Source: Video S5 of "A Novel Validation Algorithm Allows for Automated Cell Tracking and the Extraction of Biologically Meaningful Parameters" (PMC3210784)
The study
The authors film unlabelled cells in culture by automated time-lapse microscopy, detect and follow each cell by software, and test a procedure that checks the resulting tracks for errors. They also derive measures of the culture as a whole from the tracks.

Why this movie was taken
It is position 1 of 10 chosen by hand in a single dish, filmed to test reproducibility. The cells are adult stem cells from the exocrine pancreas of rat (Rattus norwegicus), passage 31, on polystyrene in medium with 10% serum at 37°C and 5% CO2, with no experimental treatment. Single greyscale panel from an inverted microscope with a 4x phase-contrast objective; the contrast mode for this movie is not stated. There is no stain or fluorescent marker; brightness is optical contrast only. The experiment lasted about three days; the frame interval is not stated for this set (10 or 15 min in the paper's other rat sets). Raw images are 1.6 µm per pixel, but the movie is resized; no clock or scale bar.

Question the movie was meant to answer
How do the cell number, the area covered and the size of the cells behave over time at this position, for comparison with the other nine?

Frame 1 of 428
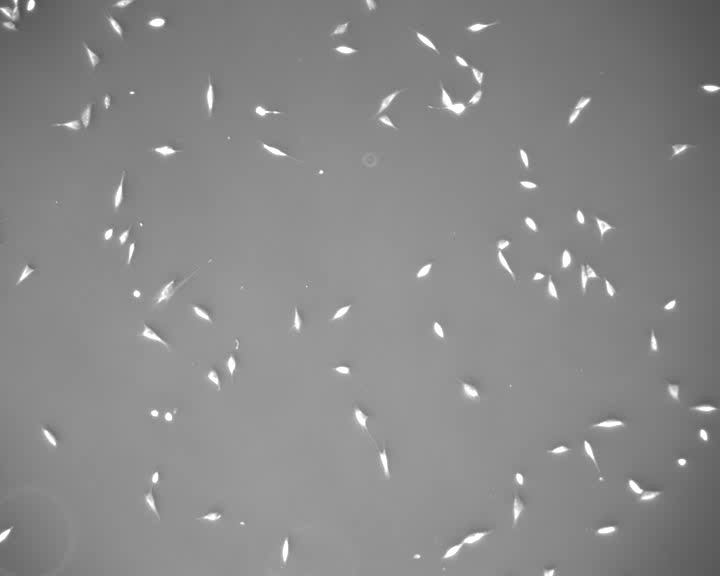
These are adherent, mesenchymal-like stem cells from rat exocrine pancreas, growing as individuals on polystyrene. Cells of this kind grip the serum proteins adsorbed to the plastic through integrin adhesions, push out actin-driven protrusions, and retract their tails to crawl. They normally round up to divide, and the daughters then respread and move apart. Without treatment, the movie probes the culture's own behaviour: how division, loss and migration across the field edges set cell number, and how number and spreading together set covered area and mean cell size.

The culture is now sparse, with roughly 80 to 90 cells covering only a few percent of the surface, so most have free space and few neighbours to restrain them. Most are attached and polarised, as their spindle shapes and tapered tails show; a few are flatter and triangular, with several protrusions. The compact, bright bodies suggest that many cells are still thick and incompletely spread, probably because they were plated fairly recently. A few small round cells could be in mitosis, loosely attached or dying, which one frame cannot decide. Some cells touch end to end or form loose chains and clusters; such pairs may be sisters or chance contacts, and only their later tracks can tell.

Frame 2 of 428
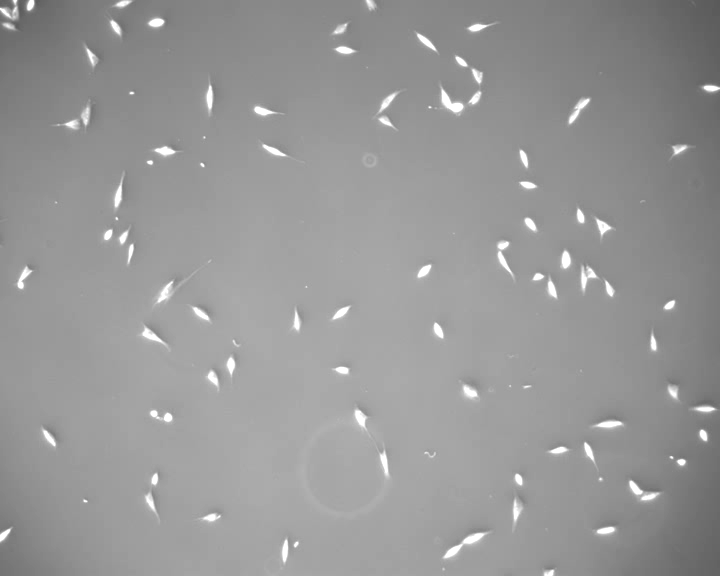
The spread cells hold their positions and shapes over this single interval. Their tapered tails and the thin process linking two of the cells persist, as expected if adhesions to the serum-coated plastic turn over slowly compared with the frame interval. No division is evident, and covered area barely changes.

The fast-changing population is the small round bodies. The one lying near the large cell with the long process has gone, another has left open ground in the upper part of the field, and new ones have appeared on bare plastic and beside attached cells. Jumping this far without leaving a trail, they are probably unattached cells or fragments drifting in the medium, left over from plating or shed by dying cells. This partly settles the earlier uncertainty: several of the round bodies were not anchored mitotic cells, so counting them would make cell number flicker. One round pair stays put and remains ambiguous: recently divided, poorly spread or dying.

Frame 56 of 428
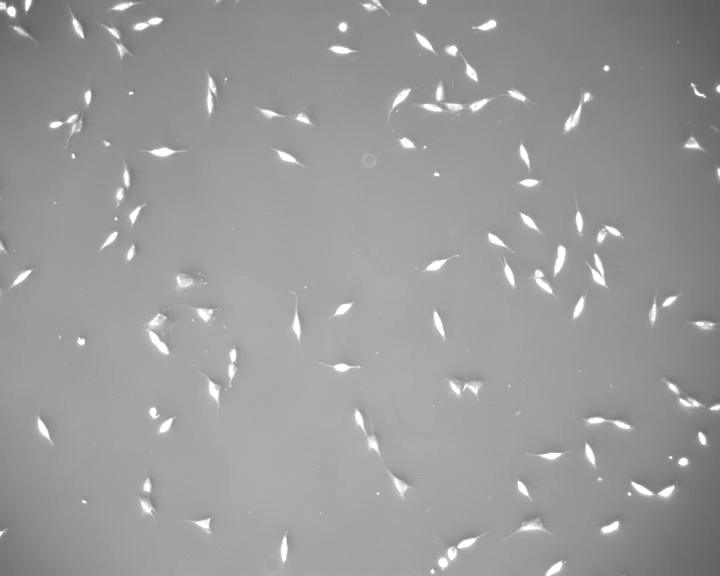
The culture is now proliferating, and division with limited dispersal is the main source of new cells: attached cells number roughly 100 to 110, against 80 to 90 before. The triangular cell in the right-hand cluster and the isolated cell below mid-field each flattened, pulled in to a bright round body, then became two cells that respread. The large cell with the long process also drew it in, rounded and left two unusually flat, probable daughters. This fits mitotic rounding, in which cells loosen adhesions and stiffen their actomyosin cortex before cytokinesis. Daughters stay close, so some new pairs are sisters.

Many non-dividing cells lengthen and grow finer tapered processes, probably as adhesion matures, yet shift little. Covered area therefore rises modestly, while smaller daughters offset the effect of spreading on mean cell size. Near the top, cells of the curved chain have rearranged into an end-to-end line.

One member of the ambiguous round pair has become a spindle, so it was alive; its partner remains poorly spread.

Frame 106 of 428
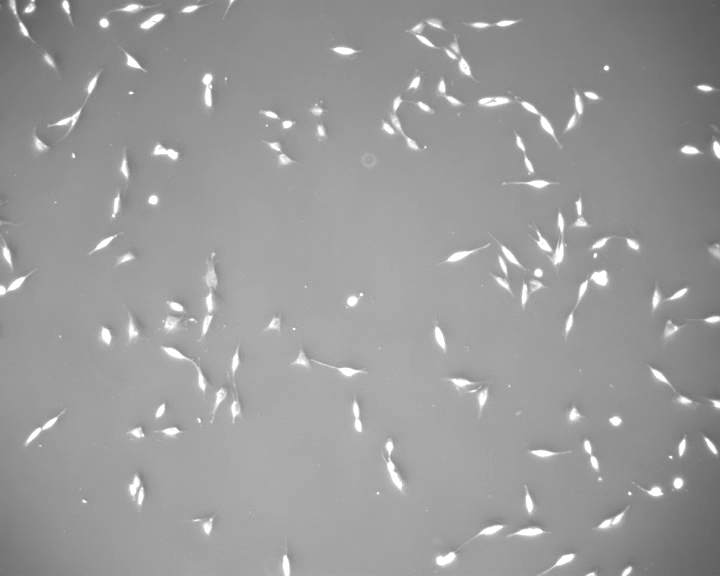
Proliferation has sped up: attached cells now number roughly 135 to 145, a gain driven mainly by divisions across the field. In the upper left-centre, three cells become six within the last part of the interval. This could reflect shared ancestry and similar cell-cycle timing, or chance.

Several spindles follow one sequence: slow interphase elongation, fast shortening into a bright body, then two daughters that respread, often end to end. The lower cell of the right-hand cluster rounds early, and its daughters then separate into long cells still joined by a thin strand. Two upper spindles divide later along their former long axis, perhaps because retained adhesions or retraction fibres orient the spindle. The joining strands could be intercellular bridges or ordinary processes.

Non-dividing cells still lengthen, as the horizontal spindle above that cluster shows. Covered area therefore rises with number and spreading, while compact new daughters probably hold down mean size. Limited dispersal makes the clusters denser, leaving much plastic bare.

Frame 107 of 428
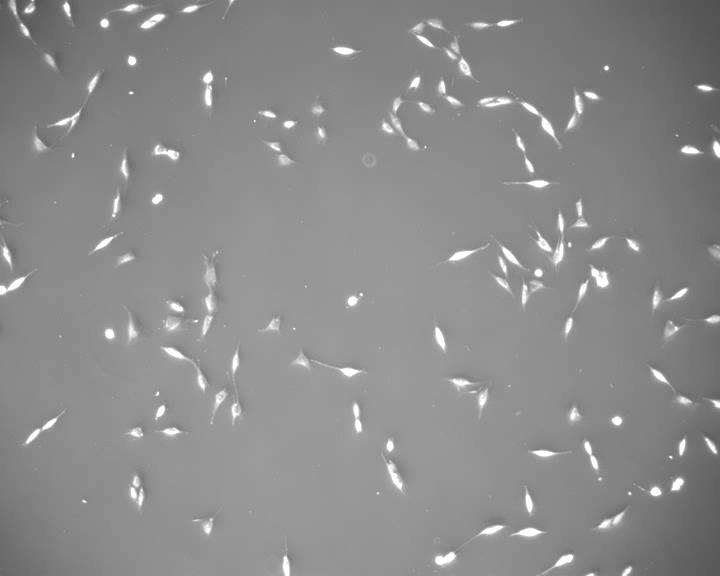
Several cells are caught at different stages of division, so one interval shows the fast part of the cell cycle against an otherwise still culture. The isolated spindle near the upper left edge pulled in its tapered ends and became a compact round body within a single frame. The oval cell beside the left-hand triangular cell also finished rounding, and the long-tailed cell at lower right has rounded with a thin remnant still trailing, probably a retraction fibre. Such speed suggests abrupt adhesion disassembly and cortical actomyosin tension at mitotic entry, though rounding alone does not guarantee division.

Two bodies that were already round, one left of centre and one at lower right, have become elongated and two-lobed, consistent with anaphase or cytokinesis. The bright pair at upper left is flattening at its ends, as expected of daughters re-adhering.

Most interphase spindles barely move. Their duller bodies may partly reflect a small focus or exposure shift, so I would not read them as widespread spreading.

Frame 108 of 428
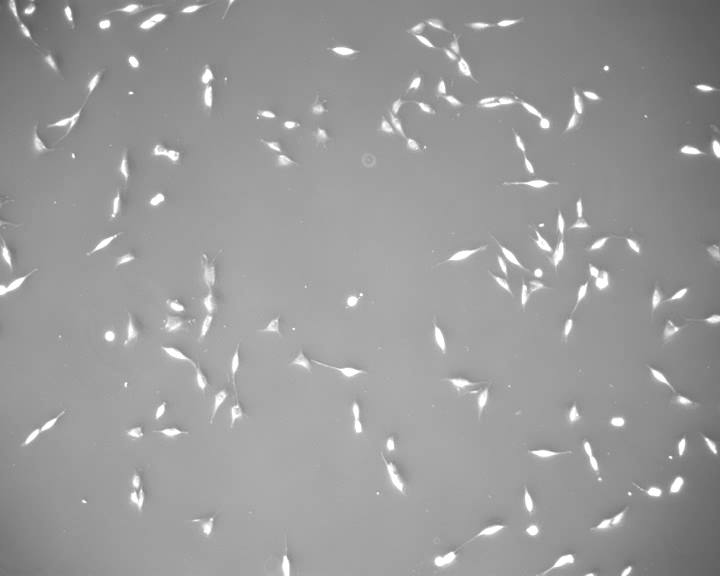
Cells keep entering and completing mitosis out of step with one another, while their interphase neighbours barely move. The lower spindle of the end-to-end upper-right pair and the horizontal spindle near the lower edge each withdrew both tapered ends and became a compact ball within this interval. Their untouched neighbours suggest an internal mitotic trigger acting on adhesions and cortex, not a local disturbance.

The round body at lower right has become a two-lobed shape, probably late anaphase or furrowing. The upper-left spindle that had just rounded is already oval, which strengthens the mitotic reading but does not yet show two daughters. The body beside the left-hand triangular cell remains round, so it may still be in metaphase or may be detaching.

The upper member of the vertical upper-left pair has become more tapered, as expected of re-adhesion. A cell at the right edge is no longer visible and probably crossed the boundary, so this loss need not mean death. Newly rounded cells temporarily reduce covered area without reducing cell number.

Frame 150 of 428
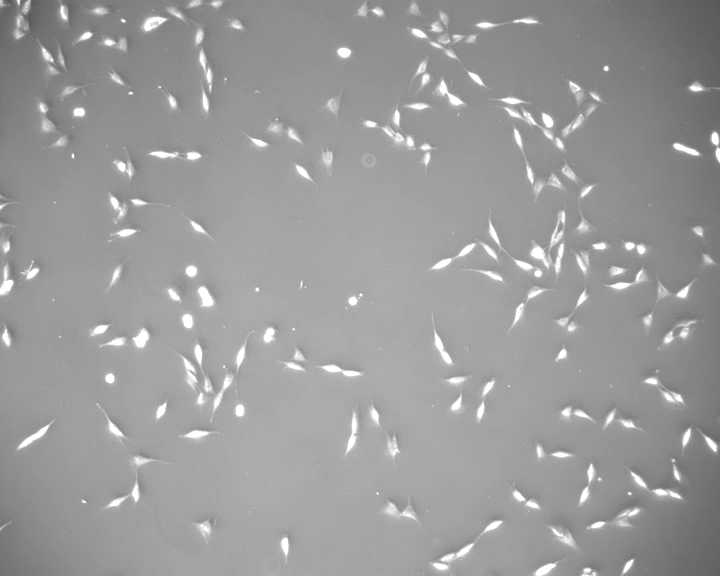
Most of the cells caught in mitosis earlier have completed it, and new divisions have lifted the population to roughly 205 to 225 attached cells. The two-lobed body left of centre was indeed in cytokinesis: its daughters re-adhered, then crawled apart, trailing long, thin processes. The round body beside the left-hand triangular cell has given way to spread cells, favouring mitosis over detachment.

The horizontal spindle above the right-hand cluster rounded and split quickly, then its daughters spread more slowly into flat cells touching neighbours. Such contacts now join cells into branching chains, probably through limited dispersal and chance meetings, although adhesion could stabilise them.

Flat cells divide too: the triangular cell once linked to a spindle below mid-field rounded and yielded two cells. A new group of rounded bodies at left suggests loosely shared cycle timing.

Two round bodies, one in open central ground and one in the right-hand cluster, persist undivided, so they are probably dead or non-cycling. Covered area rises about in step with number, so growth of older cells roughly balances the small size of new daughters.

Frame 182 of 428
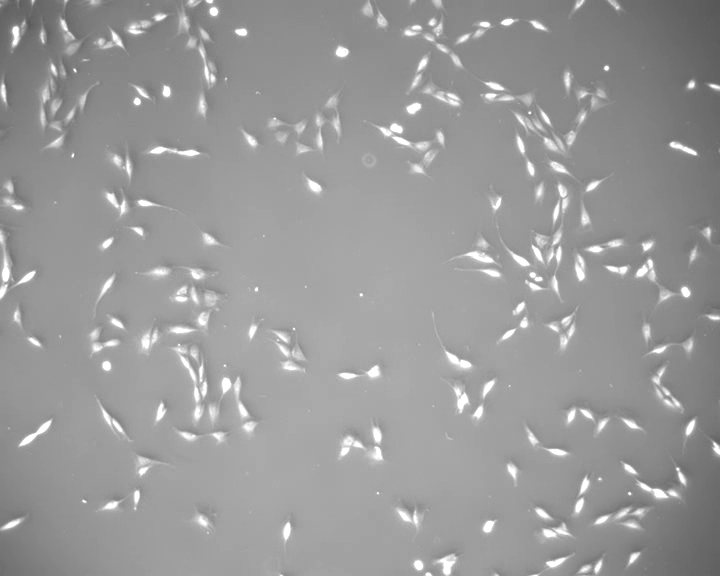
The culture is recovering spread area after a cluster of divisions while starting new ones, so number and coverage both rise, to roughly 260 to 290 attached cells. Most of the rounded group at left quickly re-adhered as flat cells, favouring mitosis; one round body below it persists and may be dead.

The flat cells in the upper centre rounded within a short span, divided and respread as a patch of flat, triangular daughters. Their parents' shape returned through mitosis, suggesting heritable differences in adhesion or cytoskeleton, or a shared local setting. Below the right-hand cluster, two touching cells also rounded, one just after the other, and split, as sisters with matched cycle timing might.

The upper long-tailed cell of that cluster crawled outward behind a forked front, its slow-releasing tail lengthening.

The central round body disappeared abruptly, supporting detachment of a dead or non-cycling cell. The persistent one in the right-hand cluster has not divided: the small two-lobed body now against it lay free on the far side of the cluster one frame earlier, so it is a drifting fragment or dead cell that came to rest there.

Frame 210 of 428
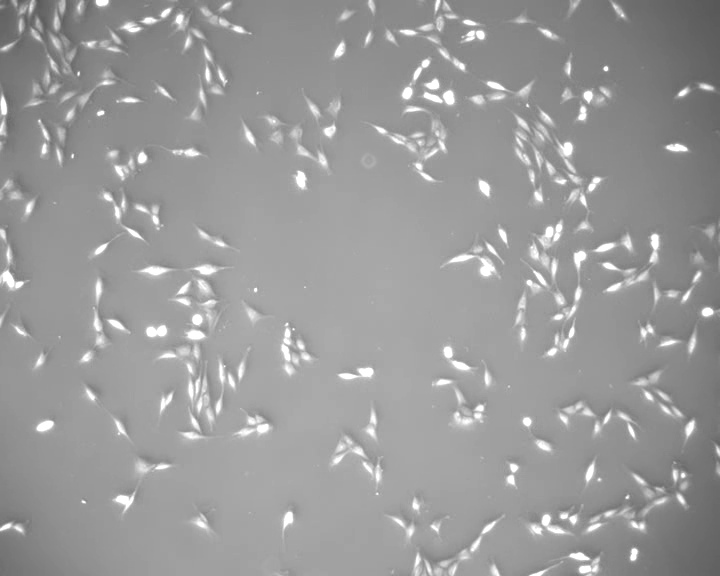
The culture remains strongly proliferative, and overlapping divisions raise it to roughly 340 to 370 attached cells. Division is locally clustered: neighbours in the lower-right chain rounded together and soon respread as a longer, denser row, while the patch upper right of centre now holds several bright bodies, probably a fresh mitotic group. Shared ancestry could explain such timing.

In the right-hand cluster, the long strand vanished when the cell at its lower end rounded; its upper partner contracted into a compact body. Losing a tethered tail could do both. The lower cell soon respread as probable daughters, and the triangular neighbour then rounded and split.

By contrast, the isolated lower-left pair moved towards one body instead of four. Its two spindles, still joined end to end, withdrew their ends within one frame and pulled together into a single round body, which later respread as one large oval. Sisters that keep a cytoplasmic bridge can round together and merge, so incomplete cytokinesis is a likely reading; two cells stuck tightly together would look similar. The persistent round body at left has gone, fitting detachment.

Daughters stay close and spindles pack in parallel, so density rises locally while the central plastic stays bare. Covered area still grows about as fast as cell number.

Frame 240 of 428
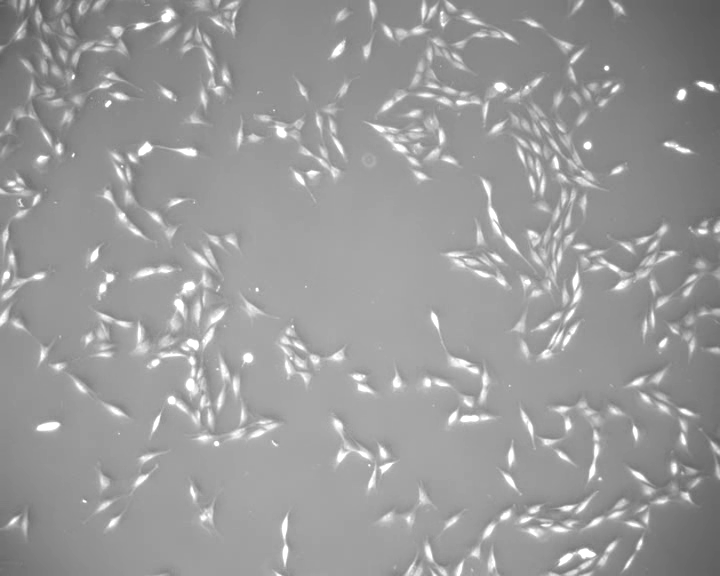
Divisions are now joining separate clusters into continuous streams, with attached cells up to roughly 440 to 480. The mitotic group upper right of centre has respread as a network of spindles, confirming that reading. The parallel bundle beyond it now merges with the right-hand cluster, where new spindles filled the gap and lengthened along a shared axis. Contact guidance by neighbours probably favours this alignment.

The isolated oval cell left of that bundle became two-lobed and split quickly; its daughters then elongated slowly end to end, the lower one reaching the cluster. Below, a rounded cell respread and pushed into bare ground on a thin tail.

Mitotic activity has shifted: coverage has caught up on the right as daughters flatten, while new round bodies stud the left-centre column, probably a fresh wave. One upper-right spindle also balled up abruptly. The merged lower-left body has lengthened as one unit without dividing, which fits a pair that failed to separate better than ordinary mitosis. The central plastic remains open, so spreading into it is still slow.

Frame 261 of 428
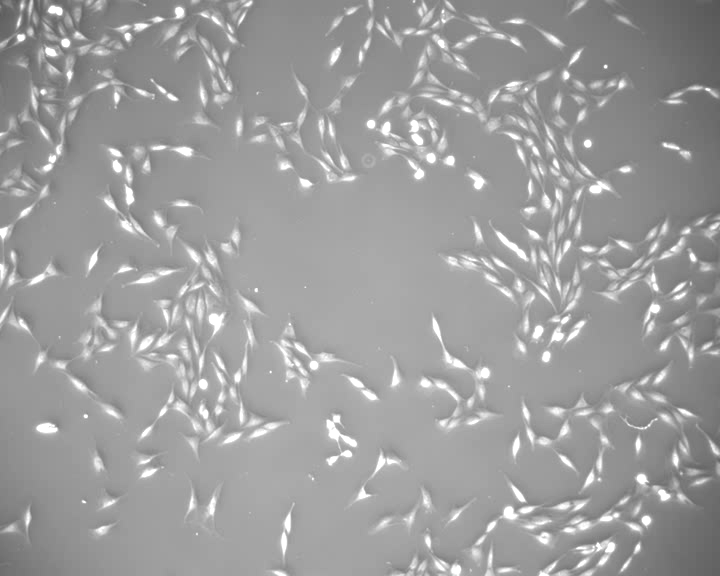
Division is again coming in local bursts, and it lifts the culture to roughly 520 to 560 attached cells. The rounded cells in the left-centre column quickly respread as densely packed spindles, confirming that mitotic wave. Late in the interval, several cells around the compact upper-centre patch balled up almost together, as did cells at the lower tip of the right-hand bundle. Below mid-field, the left-hand cells of a small group rounded and became a knot of bright bodies, probably daughters. Shared ancestry with matched cycle timing remains the likeliest cause, though local signalling is possible.

The long spindle above the right-hand bundle withdrew its process from the cell below and contracted toward its upper end, fitting mitotic entry. By contrast, one round body beside the upper-right bundle stays undivided throughout, suggesting mitotic arrest or death; the merged lower-left body also remains undivided.

Rounded cells give up spread area only briefly, so over the whole interval coverage and number rise together. The central plastic stays bare because the new cells remain close to where they were born.

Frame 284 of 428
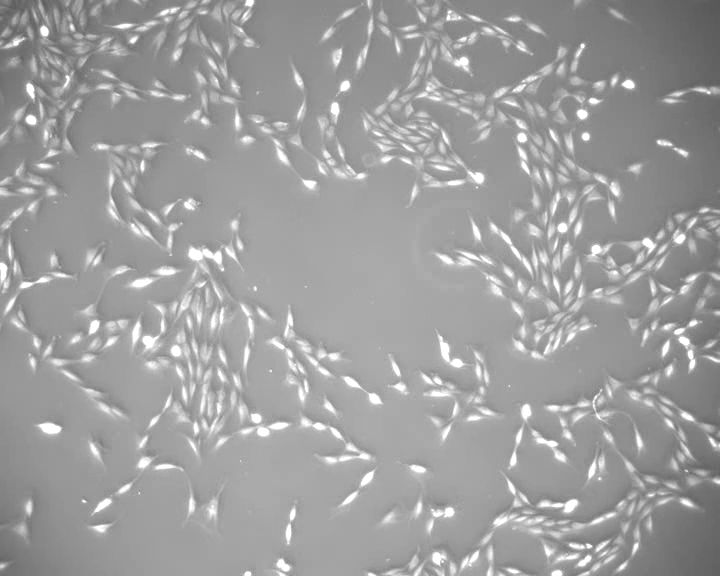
The earlier mitotic bursts are turning into spread, aligned tissue-like patches while new divisions start elsewhere, so attached cells reach roughly 640 to 700. The rounded cells around the upper-centre patch respread quickly, with a few more dividing before it became a tight bundle of parallel spindles. Those at the tip of the right-hand bundle flattened across its axis, probably because crowding limited their direction.

The knot below mid-field was indeed living daughters: they separated first into a row of bodies, then elongated more slowly into a chain reaching the left column. Division plus short-range crawling thus bridges gaps, although the central plastic stays bare.

At lower right, nearby spindles rounded, split and respread, one pair end to end. Late in the interval, round bodies appeared at the top of the left column and along the right-hand stream, probably another mitotic wave. The merged lower-left body and the round body beside the upper-right bundle still have not divided, supporting arrest or death. Covered area now reaches about a third of the surface and keeps pace with number, so mean area per cell is holding steady.

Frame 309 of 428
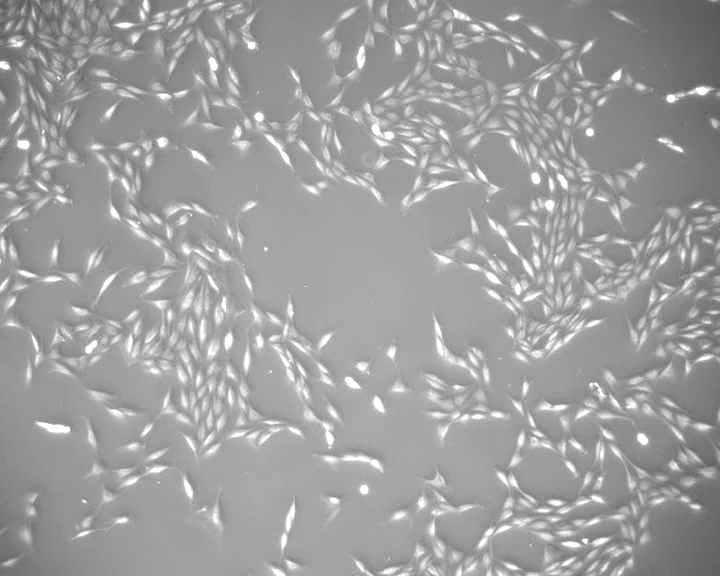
The culture is still dividing even where cells are crowded, so contact has not yet stopped the cycle, and attached cells reach roughly 780 to 850. In the right-hand bundle, scattered spindles keep rounding between aligned neighbours, while the round bodies along the adjoining stream split early and soon respread. The flat cell just outside the bundle also balled up late; flat cells, probably its daughters, soon occupied its place.

The rounded group atop the left column multiplied briefly, then flattened into spindles that join the column to the curved chain above. Likewise, elongating cells now link the upper-left strands with the upper-centre patch.

The bridge below mid-field, however, parted within a few frames late on, leaving separate segments. Such contacts probably yield when cells contract or crawl apart.

The merged lower-left body lengthened again and now shows a seam along it, so it may hold two cells lying side by side; it and the round body beside the upper-right bundle remain undivided. Coverage rises mainly by filling local gaps; the central plastic narrows only slightly.

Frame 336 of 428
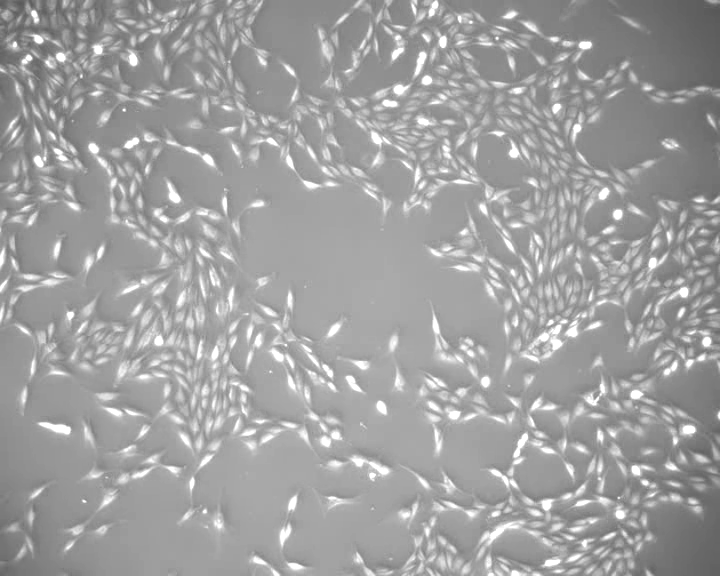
The culture is still cycling fast even at high density, with division waves now overlapping; attached cells reach roughly 920 to 1020. In the right-hand bundle, scattered interior cells round and respread first. A cluster at its tip then balls up rapidly and, by the end, is a tight knot of compact, probable daughters. The left column and the upper-centre patch run through similar bursts: the column has largely re-flattened, while the patch and the crowded upper-left corner hold fresh round bodies. Shared cycle timing among relatives remains the likeliest explanation.

Cells in the bundle's core have become duller, shorter and more polygonal. Probably repeated division and packing leave them flatter, with less room to elongate, so local mean size should fall.

Spindles below mid-field now nearly reconnect the left column with the lower-right group, along a lower path than the parted bridge. The merged lower-left body still does not divide. The central gap shrinks only at its margins, but other gaps fill fast enough that coverage, now about half the surface, rises almost in step with number.

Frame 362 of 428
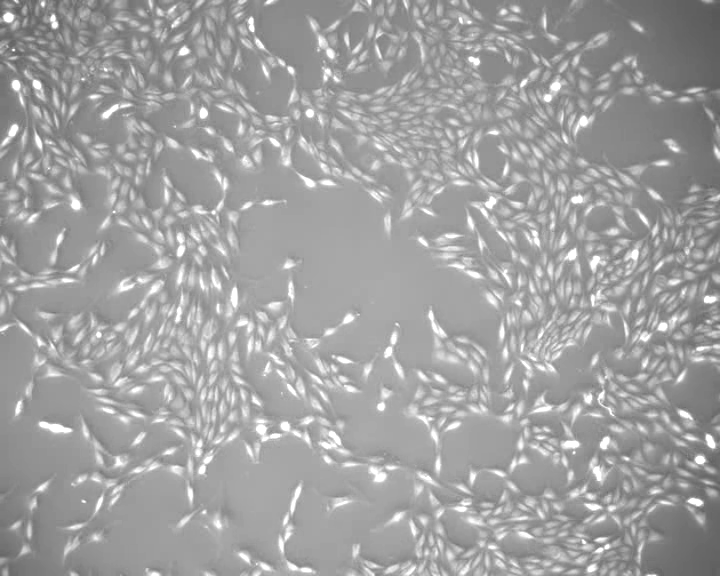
Division now slightly outpaces spreading, and attached cells reach roughly 1100 to 1250. The knot at the tip of the right-hand bundle flattened within the early part of the interval, confirming living daughters. They remain a patch of short, narrow spindles clearly smaller than their neighbours, probably because they are newly divided and hemmed in, so this burst adds number but little area.

Below that bundle, several cells around an open pocket rounded together midway, became a row of paired bodies, then respread more slowly as a small cluster. The upper-centre patch finished its burst and became a dense, duller sheet, while a brief burst at the top of the left column has mostly re-flattened.

Below mid-field, cells now form a continuous chain from the left column to the lower-right group, so that gap has closed again. At the lower edge of the central gap, spindles reach into bare plastic, but its margin advances little. A bright cell there rounded midway and has not divided, suggesting a stalled mitosis, arrest or death; the merged lower-left body also remains undivided.

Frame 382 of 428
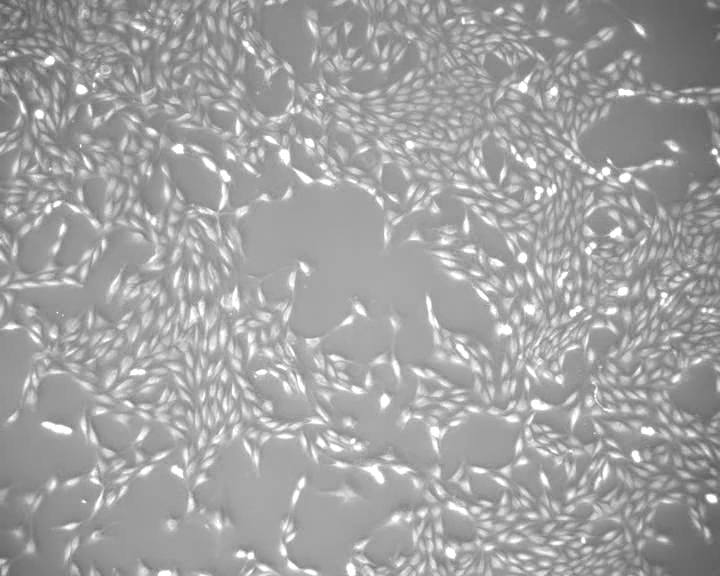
Division remains rapid even in the densest sheets, and attached cells reach roughly 1250 to 1400. Early on, a burst above the right-hand bundle rounded and had flattened within a few frames. Scattered interior cells then kept rounding between packed neighbours. Late in the interval, cells lining the lower edge of the upper-right pocket balled up nearly together and now form a row of probable sister pairs. A spur on that edge rounded and split, then its tip cell did so too, so division extends the chain into bare plastic.

The bright spindles left of the left column became a knot of round bodies, then respread more slowly. The small-cell patch at the tip of the right-hand bundle spreads a little, but its cells stay narrower and more tightly packed than their neighbours.

The round body at the lower edge of the central gap re-adhered as a bright, spiky cell, so it was alive, though it still has not divided. The gap narrows mainly below, where cells stretch thin processes across open ground. Its smoothly arched edges, like those of several pockets, suggest linked cells under tension. Coverage nears two thirds of the surface but grows slightly more slowly than number, so mean area per cell is probably starting to fall. The merged lower-left body remains undivided.

